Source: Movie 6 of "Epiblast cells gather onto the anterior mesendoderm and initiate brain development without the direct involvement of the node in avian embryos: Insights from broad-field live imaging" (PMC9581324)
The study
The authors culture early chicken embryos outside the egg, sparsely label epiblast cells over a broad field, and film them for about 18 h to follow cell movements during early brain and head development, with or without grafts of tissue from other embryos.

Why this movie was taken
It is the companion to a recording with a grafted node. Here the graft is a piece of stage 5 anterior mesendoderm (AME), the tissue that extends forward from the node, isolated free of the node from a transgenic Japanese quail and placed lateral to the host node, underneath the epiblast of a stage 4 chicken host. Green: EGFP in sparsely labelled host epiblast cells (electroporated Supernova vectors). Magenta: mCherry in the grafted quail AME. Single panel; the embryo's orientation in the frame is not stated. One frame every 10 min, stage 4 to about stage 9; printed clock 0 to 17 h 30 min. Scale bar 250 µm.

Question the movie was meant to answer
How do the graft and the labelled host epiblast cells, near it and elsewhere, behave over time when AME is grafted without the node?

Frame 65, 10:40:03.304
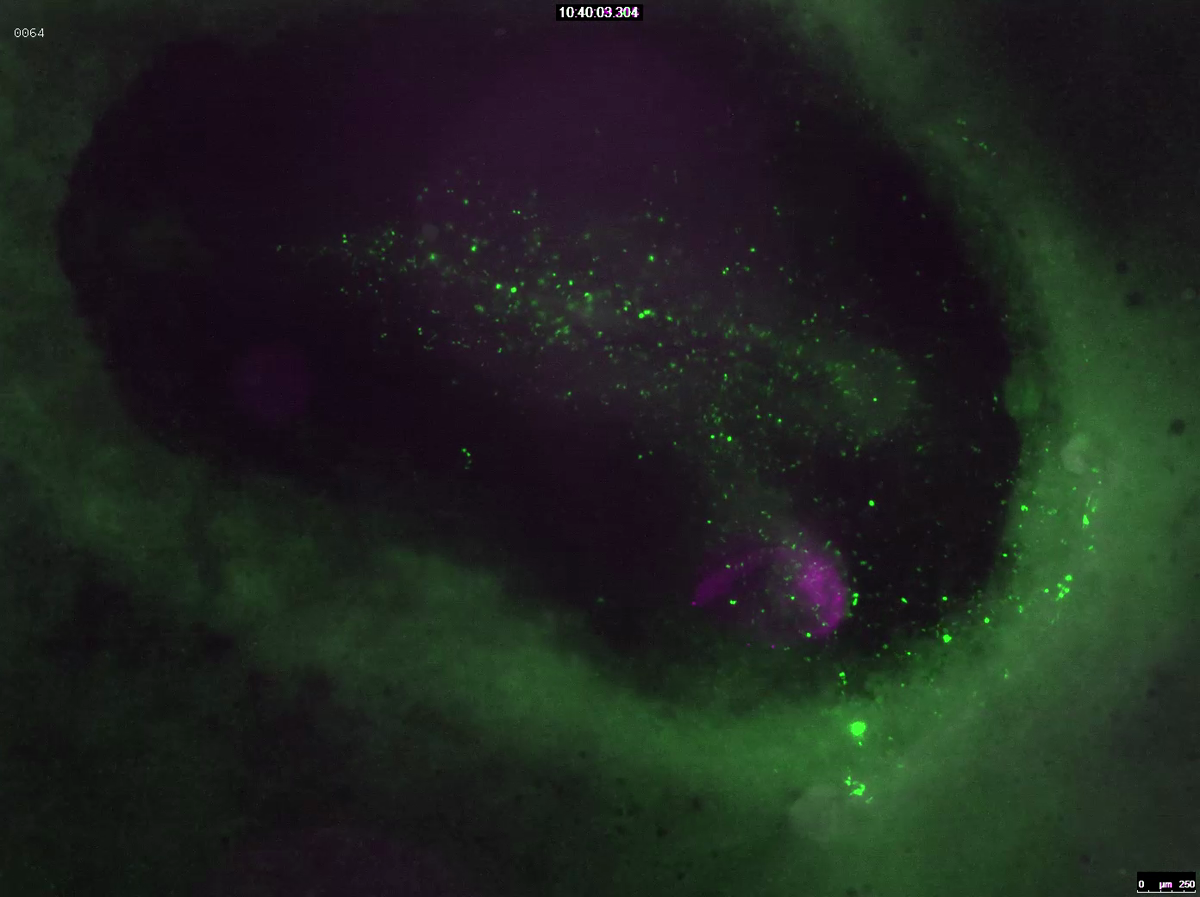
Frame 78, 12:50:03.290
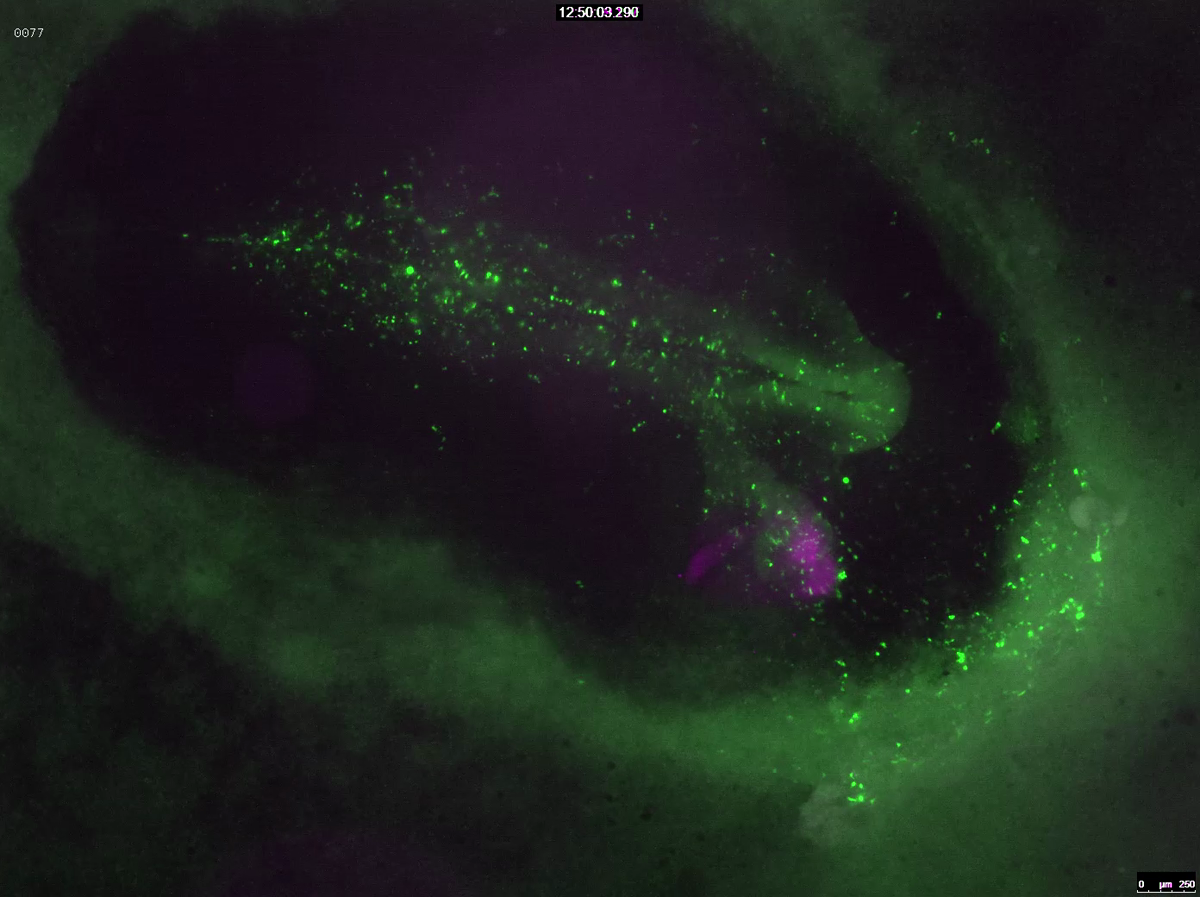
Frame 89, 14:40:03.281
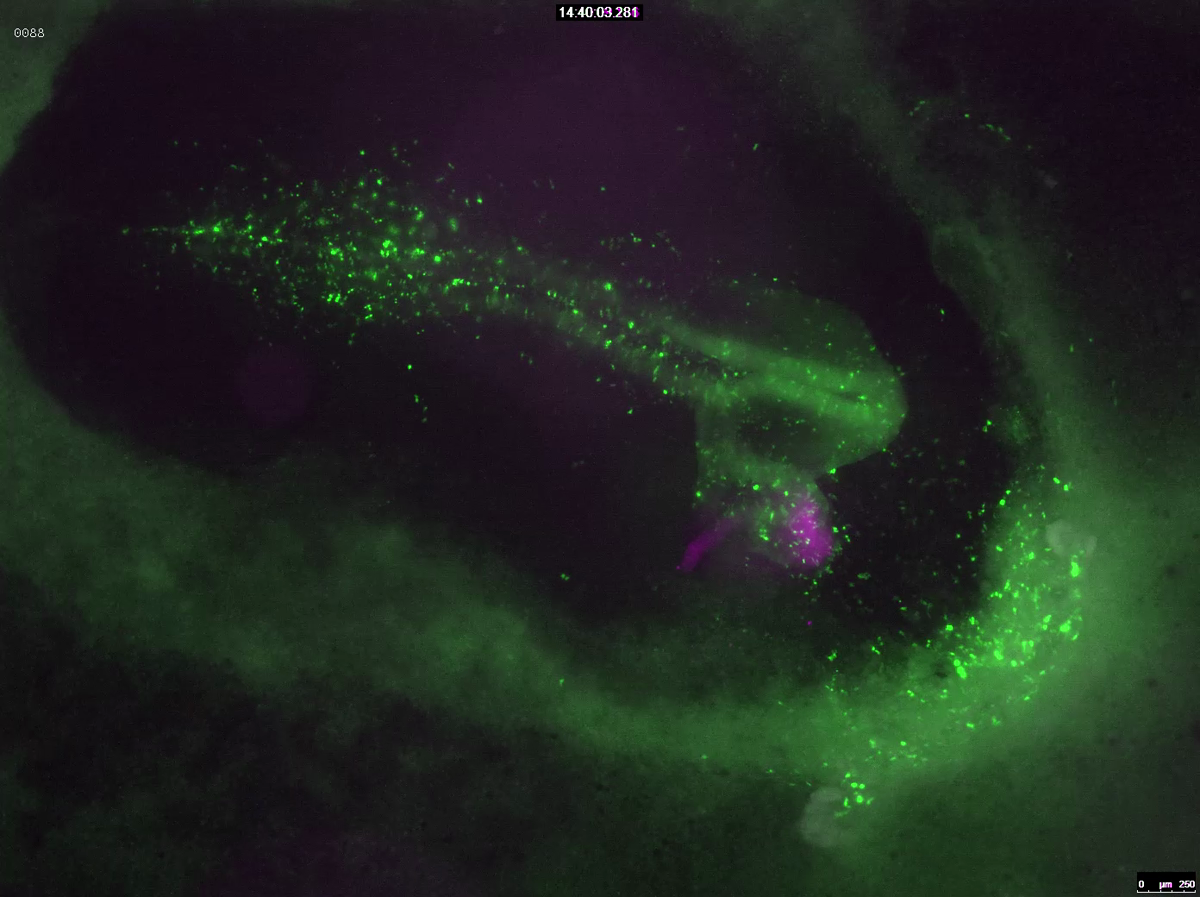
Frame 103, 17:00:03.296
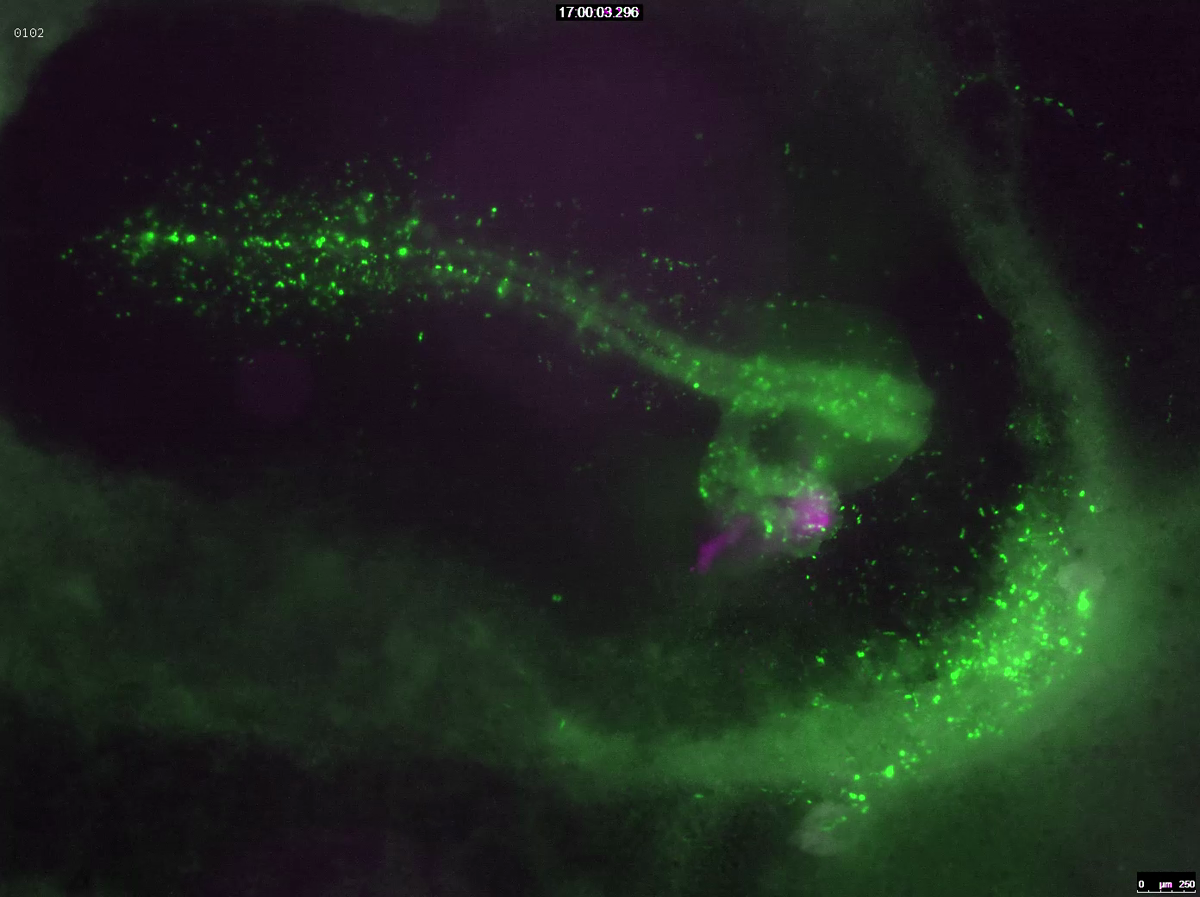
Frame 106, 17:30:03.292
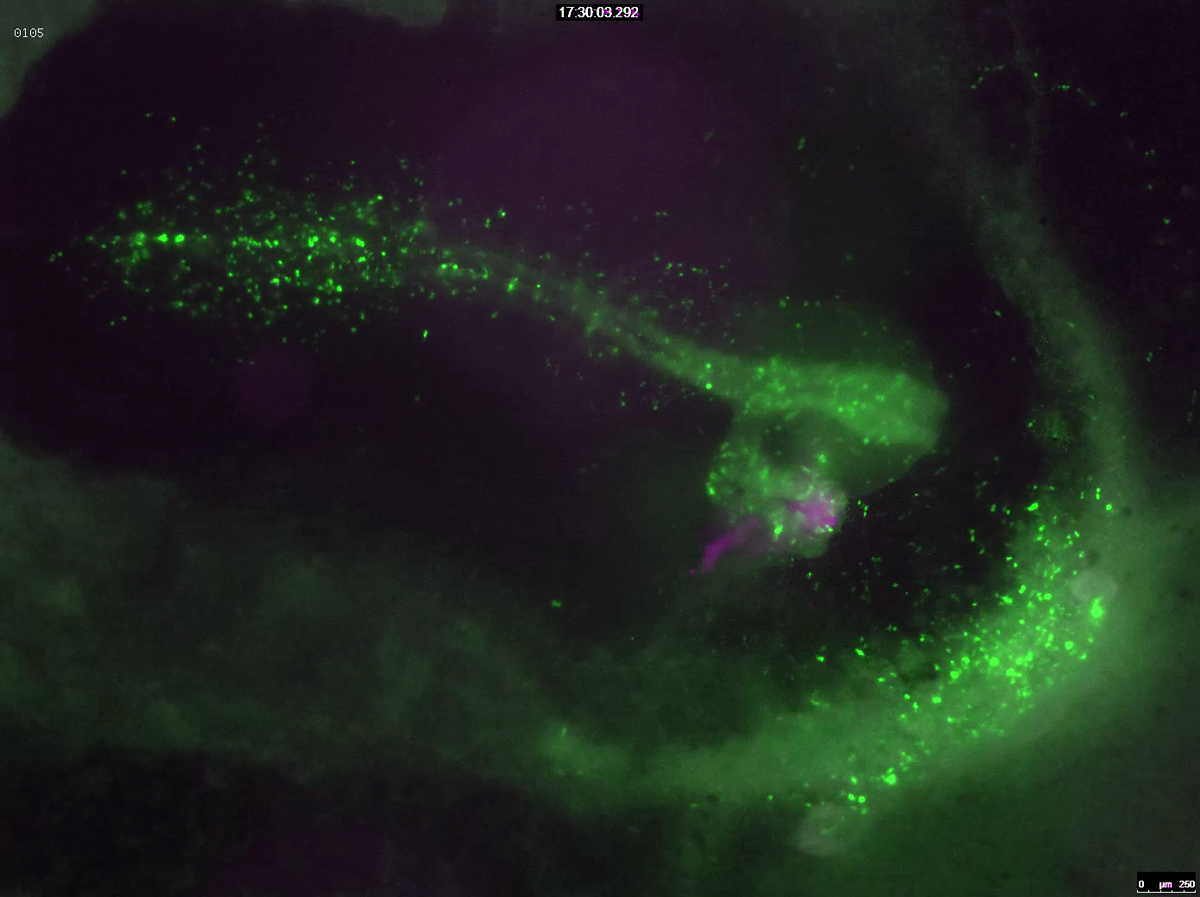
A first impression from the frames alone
The epiblast patch does not follow the posterior AME strip. Frames: the thin mCherry strip ends up oblique, pointing posteriorly and away from the host midline, with little EGFP epiblast gathered above it. The patch and bridge instead run medially into the host plate. Ectodermal and AME axes therefore diverge. Established knowledge: the notochord normally lies under the neural midline. Inference: only the anterior AME holds or gathers epiblast, while host convergence wins behind it. This separates the recruiting ability of the two parts within one graft.

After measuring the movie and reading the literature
Outer sheet slides off graft's rear end
In one chick embryo with a grafted strip of head-organising tissue, the overlying cell sheet travelled together with the front of the graft but slid past its rear end, which was left bare and pointing away from the host midline.

Limits first: this is one embryo, no second isolated-AME movie was available, and no sections or markers exist for it. The test that the 'recruitment' claim needs, local convergence over front and rear during early gathering, cannot be run because labelled cells are scarce before about frame 40. Where it could be run (frames 43-97) it did not separate front from rear, although it detected the host midline in 9 of 9 windows.

The picture itself is real. The quail AME becomes a bulky anterior mass and a thin rear strip. Host epiblast covers the mass and the front of the strip, and a bridge runs from there to the host plate. About 200 µm of rear strip stays bare and points away from the midline. At frame 106 green over the strip is 42, against 46 beside it and 100 over the mass. The strip was already curved by frames 30-40, earlier than the first reader stated.

A template tracker, checked on overlays, gives the clearest new result. From frame 55 to 103, 41 of 43 cell-windows near the tail moved medially faster than the tail, a mean slip of about 150 µm. Around the anterior mass 98 of 221 did, so sheet and graft travelled together there. The windows share cells, so the counts are not independent. The chord of the graft turned from 1° to 22°. Cells medial to, over and lateral to the strip all moved the same way (11 of 11). Nearer the covered part slip is weaker, 6 of 13 in one window, and it fades at the end (3 of 5).

The first reader's inference is therefore partly supported: the front holds epiblast and the rear does not. That only the front gathers it is untested. Lack of activity, poor apposition, tissue identity or simple host pull could each explain the slip.

The node-graft movie shares the mid-graft bridge and bare posterior end, but that end is the node bulb, its strip is covered and its tilt is opposite.

Fig. 5B of the source prints these frames, and its outline leaves out the rear strip without comment, while legend and text describe a covered notochord and activity along the entire AME. Figs 4 and 6-8 do not address it. The primary paper reports that the two brain axes approach by plate folding, in this embryo among others. What remains is the slip over the bare rear end: a modest caveat from one embryo.

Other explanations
1. Anterior AME actively gathers epiblast and rear AME lacks that activity (first reader's stronger claim), about 20%. For: accumulation only over front and middle. Against: local velocity-gradient fits in frames 43-97 do not show more convergence in front. Strip divergence CI spans 0 in 7 of 9 windows and is negative in 2 (-0.06 and -0.12 per h). Anterior divergence CI is negative in 2 of 9 (-0.09, -0.07). Host midline is detected (dvy/dy significantly negative in 9 of 9). Strip n is 6-12 cells, and gathering before frame ~40 is hardly labelled, so untested rather than refuted.
2. Sparse labelling behind the graft as sole cause, about 5%. For: few spots there from the start. Against: diffuse plate signal also ends sharply beside the strip, and slip does not depend on density.
3. The rear is a different tissue, a cut edge, or lies deeper and poorly apposed, about 15%. No sections or markers of this embryo; widefield gives no depth. This could itself cause the slip.

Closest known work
PMC9017232 (opened, text passages), the primary paper for this recording (its Movie 8, Fig. 5D). Same: 7 filmed AME grafts elongate to 514±62 µm and gather epiblast, brains fuse posteriorly, and primary and secondary axes approach by plate folding, analysed in this embryo among others (Fig. S11). It says AME underlies the secondary brain in all anterior node grafts. Left as new: the bare rear end and epiblast slip over it, not mentioned in the passages read; its supplementary figures were not available to me.
PMC9581324 (source, opened): as above.
PMC13380968 (opened, passages): chick neural plate can fold without axial mesendoderm; it cites the 2022 grafts as promoting convergence; no such slip in the passages read.
PMC5791209 (search result only): floor plate and notochord; not tested further.

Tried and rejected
Threshold-based tip tracking was noisy and was replaced by template tracking; the first seed landed mid-strip on a labelled cell and was redone from the tail. Display or dimming artefact: the rear strip stays clear in red, and its green was compared with lateral tissue in the same frame. Velocity-gradient test: finds the host midline, does not separate front from rear. Cell spread across the strip: too few cells (1-4). First Movie 5 crop missed the graft, redone.

